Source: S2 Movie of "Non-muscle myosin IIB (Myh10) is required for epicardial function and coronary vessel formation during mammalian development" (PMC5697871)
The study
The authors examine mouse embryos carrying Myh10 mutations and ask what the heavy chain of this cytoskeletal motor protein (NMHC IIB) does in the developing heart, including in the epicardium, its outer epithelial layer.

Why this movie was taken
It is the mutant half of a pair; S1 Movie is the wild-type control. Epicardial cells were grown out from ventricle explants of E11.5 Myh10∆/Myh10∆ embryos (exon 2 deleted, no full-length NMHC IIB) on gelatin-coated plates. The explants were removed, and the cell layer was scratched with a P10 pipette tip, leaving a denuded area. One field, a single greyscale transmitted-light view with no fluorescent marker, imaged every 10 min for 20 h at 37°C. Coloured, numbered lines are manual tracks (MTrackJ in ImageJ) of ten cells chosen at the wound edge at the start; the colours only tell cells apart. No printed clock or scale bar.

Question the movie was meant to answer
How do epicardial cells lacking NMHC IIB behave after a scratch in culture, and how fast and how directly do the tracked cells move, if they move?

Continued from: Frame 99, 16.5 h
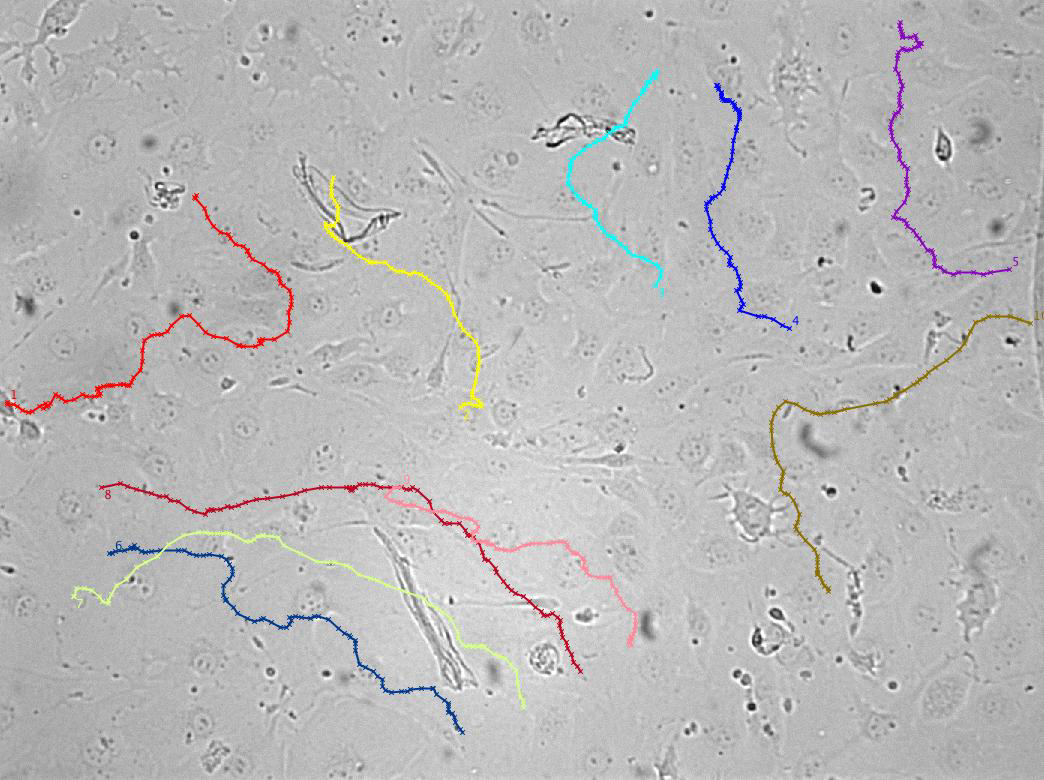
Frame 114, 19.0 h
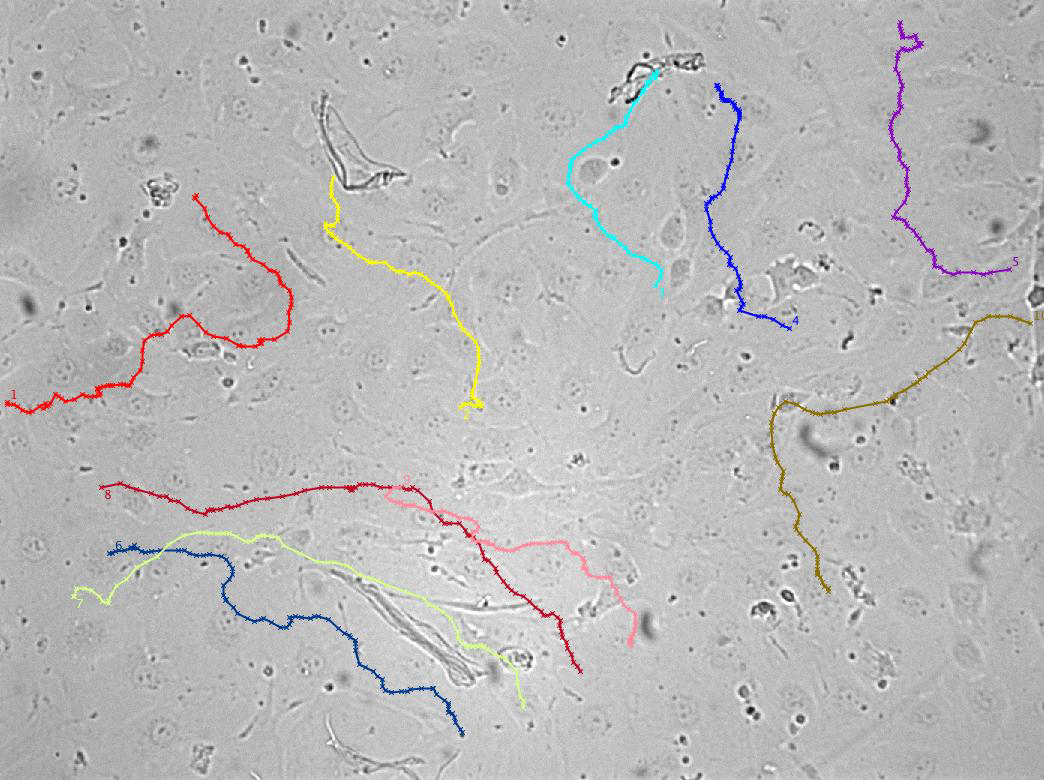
The wound stays closed while single cells in the continuous layer round up, divide and respread. Beside the end of cell 3's track, a granular flat cell rounds to a smooth refractile oval that at 18.5 h holds two short parallel bars across its middle, most likely the separating chromosome sets of anaphase. It is two bodies at 18.7 h, low and separate by 19.0 h. Chromosome segregation, cleavage and respreading therefore still work late in the culture without full-length IIB, with IIA the probable furrow motor.

Other contracted cells follow the same course. The spiny cell beside cell 10's path is two bodies at 16.6 h and flat by 16.8 h. A cell below cell 2's endpoint is paired at 17.0 h, and the branched, refractile cell on cell 2's path at 17.3 h is two bodies on either side of the track by 17.5 h, spread by 17.8 h. Two angular cells near cell 4's endpoint have contracted and look lobed by 19.0 h, probably cleaving too. The layer does not tear open as these cells round.

The shrunken body beside cell 5 is gone from its place by 18.7 h, consistent with a dying cell detaching. No track lengthens, so speed and directness can't be judged here.

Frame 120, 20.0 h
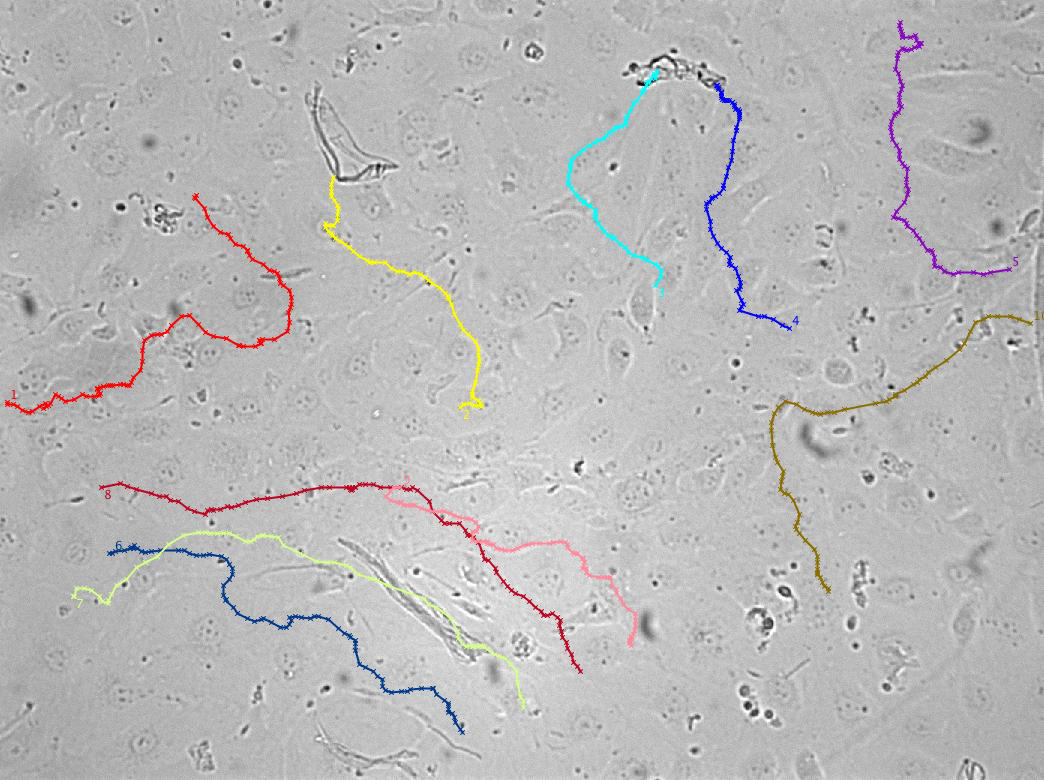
The healed sheet ends the recording still closed and still dividing. Below cell 3's endpoint, a flat cell draws in at 19.5 h, is refractile and lobed at 19.7 h, and by 19.8 h has become two lens-shaped cells. At 20.0 h they are separate, each apparently with a nucleus, which makes this one of the stronger cases for division. A cell near the bend in cell 10's track goes from angular to a joined pair at 19.7 h and two ovals at 19.8 h, and one just beyond cell 8's track goes from a triangle at 19.3 h to two round bodies at 19.5 h, nearly lost in the layer by 19.8 h. IIA probably powers these furrows.

The cell by cell 9's endpoint contracts, and at 19.7 h a cleft appears across it, with two spreading parts at 19.8 h, so it too has probably divided. The angular cells near cell 4's endpoint flatten as pairs.

Without full-length IIB, these cells migrated, closed the wound and apparently divided. Their turns and stalls need the wild-type comparison before they can be called a defect.

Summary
Epicardial edge cells close a scratch by extending actin-driven lamellae over gelatin and drawing their bodies after them, normally with myosin II contractility. Here, without full-length NMHC IIB, edge cells were already protruding at 0 h and moving by 2.5 h. Both sheets advanced unevenly: cells stalled, turned and resumed, and cell 1 made a long detour along the margin between about 4.7 and 8.9 h. Nuclei filled much of the gap by 11.4 h, and no denuded strip remained at 13.9 h. As the sheets met, cells 2 and 4 turned sideways, probably through contact inhibition of locomotion. The layer then stayed closed to 20 h while cells went on dividing.

More than thirty cells, at the edge and deep in the sheets, drew in, became pairs and flattened, most likely dividing. Clear examples run at 7.7–8.7 h and at 18.3–19.0 h, where two chromosome-like bars separate before cleavage. Myosin IIA probably supplied the remaining contractility, but this unlabelled movie cannot show which motor acted.

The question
Largely answered for this field. Cells lacking full-length IIB migrate and close the wound (0, 8.9, 11.4 and 13.9 h). Up to 8.9 h, the tracked cells covered roughly 0.9–1.7 nuclear diameters per hour, cell 7 the fastest and cell 3 the slowest. Speed in micrometres cannot be read without a scale. Net displacement was on average about 0.8 of path length over that time (0.5 to 0.9); over the full tracks it was about 0.5 for cell 1 and 0.9 for cell 8. Yet cell 8's straight path ran largely along the wound, so persistence and direction toward closure are separate. In the wild-type S1 Movie, nine tracks measured the same way averaged about 15% slower over this period, with net displacement near 0.9 of path length (0.8 to 1.0). So the mutant cells are not slower here and perhaps slightly less direct. That agrees in direction with IIB-null fibroblasts, which move faster but less persistently [PMC3535348]. The spreads overlap and there is one field of each, so this is no proof of a defect. The wild-type gap was wider at the start and still partly open at 20 h, so closure times cannot be compared. Calibrated tracks and replicate explants are needed.

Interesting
1. Cells 6–9 streamed the same way along their margin, with cell 1 ending up going that way too, while cells 4, 5 and 10 finished moving oppositely (8.9–15 h). The pattern is clear; the cause is not. Junctional coupling or free space beyond the field could guide them. Test it with wider fields, velocity correlation and cadherin blocking.

2. Most flat cells that contracted into stars went on to split, but a few did not: the cell ahead of cell 1 became compact at 6.9 h and was flat again, as one cell with one nucleus, by 7.2 h. I am confident of that case. Unstable cortical tension from the remaining myosin could cause it, or an ordinary rear retraction. Compare event rates with wild type, image RhoA and IIA, and inhibit ROCK.

3. Cells went from flat to paired in only 20–30 min, and wild-type cells do the same, so brief mitotic rounding appears normal for this thin epithelium. In the pairs followed here, both bodies respread and none was seen to fuse back, so cytokinesis seems to tolerate IIB loss in these cells, unlike in cardiomyocytes, where its depletion impairs it [PMC3535348]. Whether some cells become binucleate is untested. Label histone and membrane, image every 1–2 min, count binucleate cells, and deplete IIA.

